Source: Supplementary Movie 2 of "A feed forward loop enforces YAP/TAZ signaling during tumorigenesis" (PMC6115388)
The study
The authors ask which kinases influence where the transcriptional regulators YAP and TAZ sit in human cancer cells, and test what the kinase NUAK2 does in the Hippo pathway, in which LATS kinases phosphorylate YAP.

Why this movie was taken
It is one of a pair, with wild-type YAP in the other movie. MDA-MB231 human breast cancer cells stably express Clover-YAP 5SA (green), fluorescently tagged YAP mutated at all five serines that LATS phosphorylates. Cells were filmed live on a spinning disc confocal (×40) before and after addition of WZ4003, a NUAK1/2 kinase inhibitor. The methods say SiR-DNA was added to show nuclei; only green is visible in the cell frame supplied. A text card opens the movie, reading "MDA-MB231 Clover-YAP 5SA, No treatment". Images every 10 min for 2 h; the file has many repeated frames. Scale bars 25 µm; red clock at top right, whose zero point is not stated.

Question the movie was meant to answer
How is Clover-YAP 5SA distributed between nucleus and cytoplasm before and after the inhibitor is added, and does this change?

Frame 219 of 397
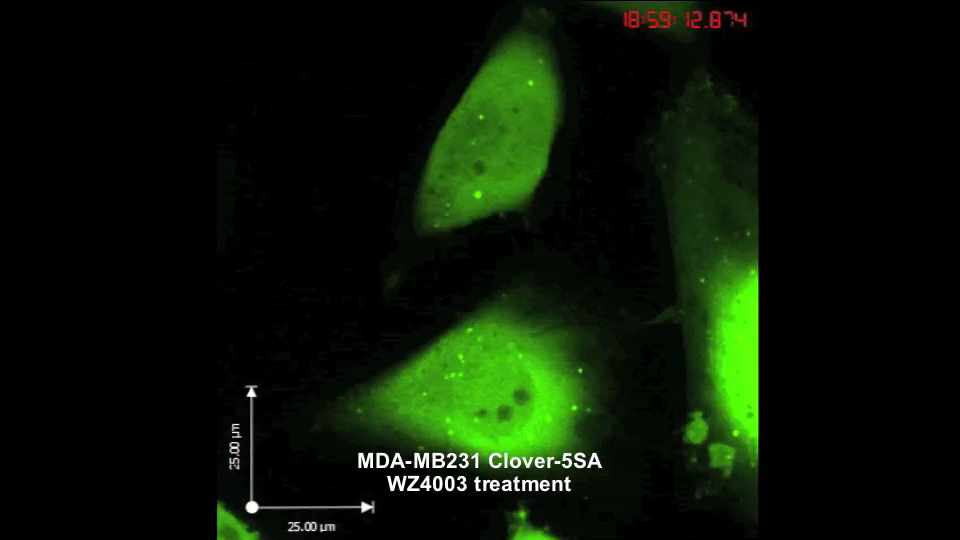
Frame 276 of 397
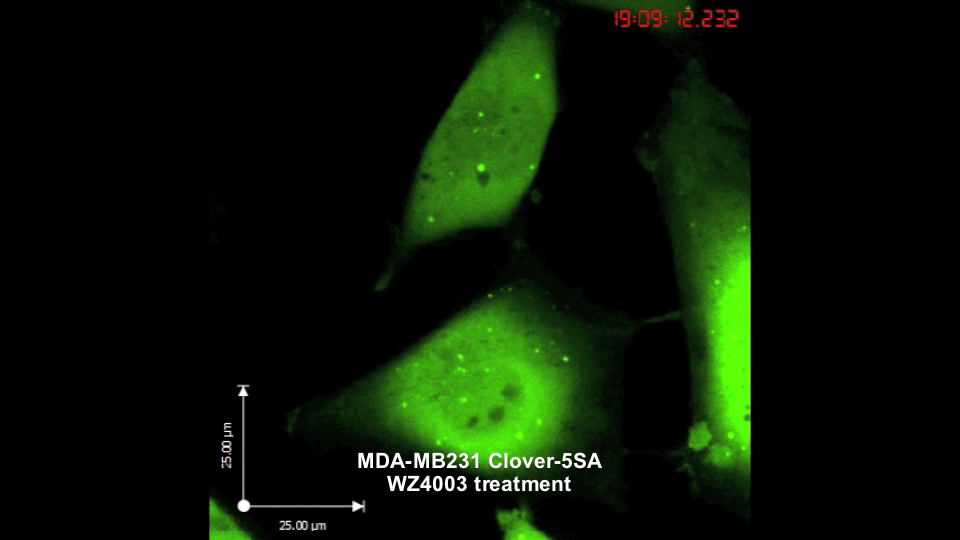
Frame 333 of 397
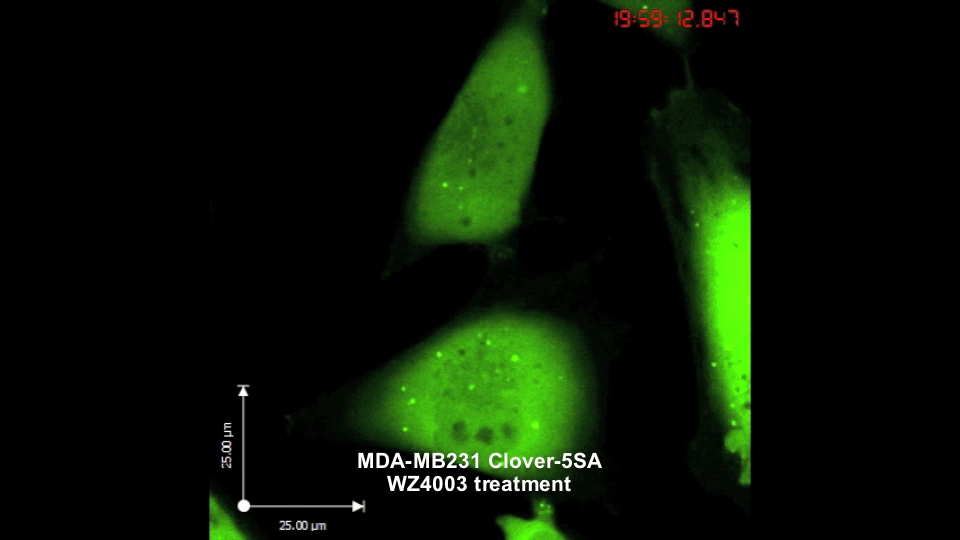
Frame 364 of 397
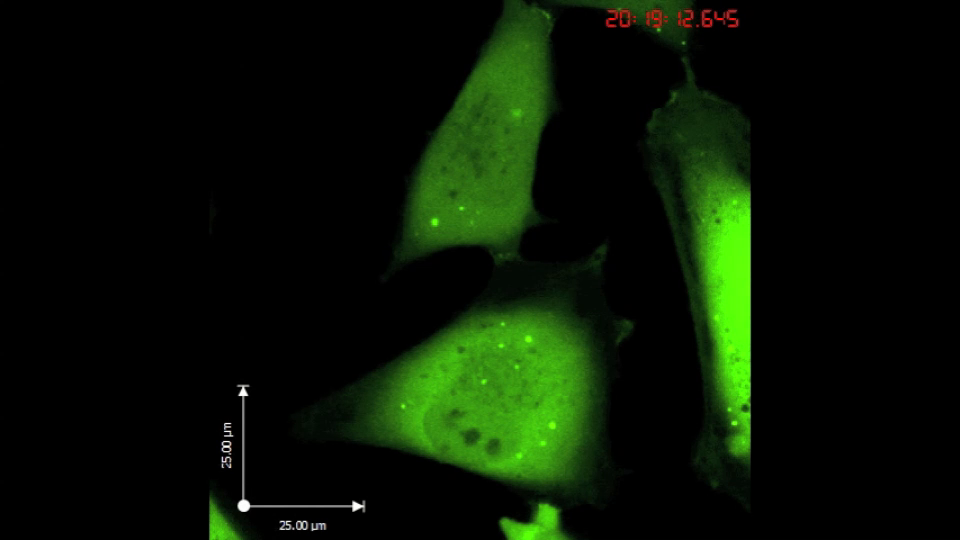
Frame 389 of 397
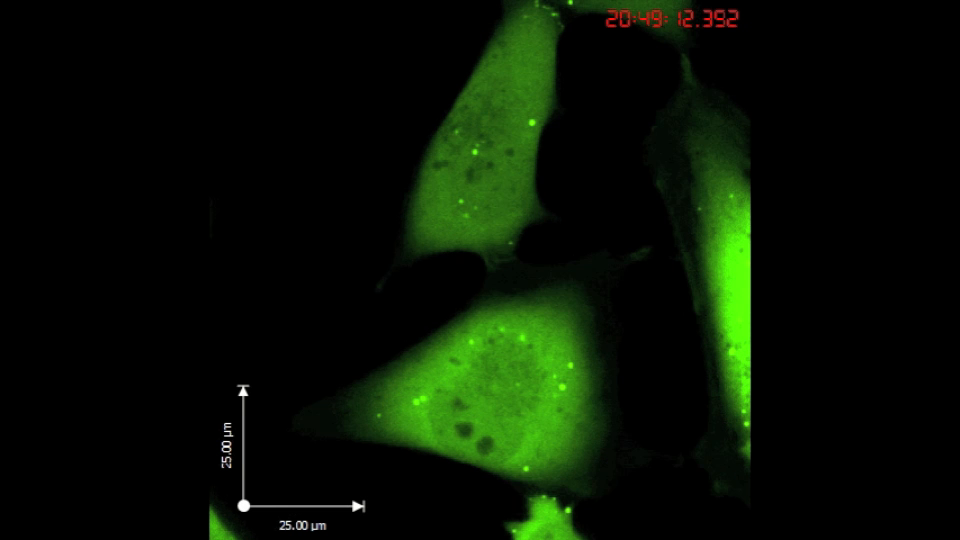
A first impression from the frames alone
The nucleus turns one way by about a quarter turn under WZ4003 without losing YAP 5SA. The nucleolar row goes from one diagonal (19:09), through level (about 19:50), to the opposite diagonal (20:19–20:49) without swinging back. The readable nuclear border also changes from the bright neighbour's side early on to the opposite side later. The untreated neighbour's large and small nucleoli keep roughly the same orientation for 110 min. Nuclear rotation is known to need uneven cytoskeletal pulling, often by dynein on microtubules, and is usually restrained by actomyosin anchorage. NUAK inhibition should lower MYPT1 phosphorylation and tension, so loosened nuclear anchorage is a plausible but unproven cause. The nucleoplasm stays near 0.8–0.9 of the cytoplasm throughout, so turning and YAP retention are separable here.

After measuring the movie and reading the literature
A nucleus turns, with or without drug
In one drug-treated cancer cell the nucleus turned about a quarter circle inside a cell that did not turn, but one of two untreated cells in the same movie also turned its nucleus, somewhat less, so two cells cannot show that the drug caused it.

What cannot be tested comes first: neither movie has a vehicle arm, the treated cells are different cells in different fields, and the SiR-DNA channel is not supplied. A drug effect on nuclear rotation therefore cannot be shown or excluded here.

The turn itself is real, in the one treated 5SA nucleus that can be tracked. Its three nucleoli turn 85 degrees clockwise on screen over two hours, or 94 degrees from 19:09, and fit a rigid rotation to about half a micron. The nucleoli are not simply rearranging, and the visible nuclear border moves with them. The cell axis changes by only 5 degrees. There are small backward steps, and some out-of-plane tilt is possible.

The control claim fails in one of two untreated 5SA cells. In the upper one the large nucleolus turns 73 degrees in 100 minutes, 55 of them relative to the cell. A second faint spot agrees at seven time points, though I chose it by eye among candidates, and a texture-based check gave no result. The other untreated nucleus turns 35 degrees, all with its cell.

Evidence on the other side deserves equal space. Relative to the cell, the treated nucleus turned faster, 51 degrees per hour against 30 and 6. In the wild-type movie one treated nucleus swings by about 64 to 70 degrees, mostly within twenty minutes, in the opposite direction, while three untreated nuclei turn 24 to 30 degrees. That makes two large turns among three counted treated nuclei and one among five untreated. Such a count cannot separate drug from chance, cell shape or field.

The paper's Supplementary Fig. 4b is the only comparison with vehicle. By eye, none of four WZ4003-treated nuclei makes a quarter turn over two hours, and they resemble the DMSO nuclei. The text and Methods passages read do not mention rotation.

The mechanism is untested. WZ4003 lowers MYPT1 phosphorylation, but the nearest paper opened reports that untreated Caco-2 nuclei rotate at about 50 degrees per hour and that inhibiting myosin II mostly stops it. Lower tension need not free a nucleus.

YAP 5SA shows no large nuclear loss during the turn. My crude nucleus-to-cytoplasm ratio falls from 1.0-1.2 to 0.94-1.0, so a small decline is not excluded and 0.8-0.9 was not reproduced.

Conclusion: one genuine nuclear rotation of a known kind, also present in one untreated cell. What is left as new is its sighting in MDA-MB231 cells, not a drug effect.

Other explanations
1. WZ4003 loosens actomyosin anchorage and frees the nucleus (about 10%). For: WZ4003 lowers MYPT1 Ser445 phosphorylation; the largest relative turns are in treated cells. Against: a 55 deg relative turn without drug; 0 of 4 treated nuclei visibly turn in Supp. Fig. 4b; in Caco-2, blebbistatin or myosin II depletion suppresses rotation.
2. Treated cells' different shape or a retracting edge, not NUAK inhibition, turns the nucleus (about 7%). For: treated fields hold different, differently shaped cells. Not separable here.
3. Focus change or nucleoli rearranging in a fixed nucleus (about 2%). For: nucleolar contrast changes, a fourth small one appears at 20:29, one optical plane. Against: the pattern is rigid to about 0.5 um through 85 deg and the visible border moves with it. Some tilt is possible.
4. Whole-cell or stage turning, or repeated frames (about 1%). Against: cell axis -5 deg; clock readings of the averaged segments rise in order.

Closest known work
PMC12387757 (opened), nearest: isolated, untreated Caco-2 nuclei rotate clockwise at about 50 deg/h with the cytoplasm; blebbistatin or myosin II depletion mostly stops it. Same: nucleus turning within a human carcinoma cell at a similar rate. Differs: n=22, persistent and one-handed; here single cells, two hours, both directions. Left as new: only that it is seen in MDA-MB231 cells; no drug effect.
PMC3969223 (opened): WZ4003 lowers MYPT1 Ser445 phosphorylation and slows MEF migration; the passages read do not deal with nuclear rotation.
Seen in search only: PMC6237597 (Caco-2 nuclear rotation); PMC10175612 (WZ4003 reduces prostate stromal contraction); PMC5527285 (MYPT1 loss damages nuclei). One search for rotation in MDA-MB-231 returned no matching title.
From memory only, not found by checks: dynein-driven and actomyosin-driven rotation of fibroblast nuclei.

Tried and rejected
Automatic centroid of the textured perinuclear zone: NaN, then too noisy. Orbit of nucleoli round the cell centroid: caption and crop cut the cell. WT nuclear masks in a check failed at several times; replaced by a check, whose first two time points also fail (nuclear area about 1,090 px). Polar registration of the untreated upper nucleus returned no output, so that rotation has no texture-based check. Narrow treated 5SA cell: not trackable. Second spot in the untreated nucleus: not picked at 0, 20, 40 and 100 min (candidates inconsistent or ambiguous). WT cell C jumps tens of degrees between some frames, so only its net value is used.

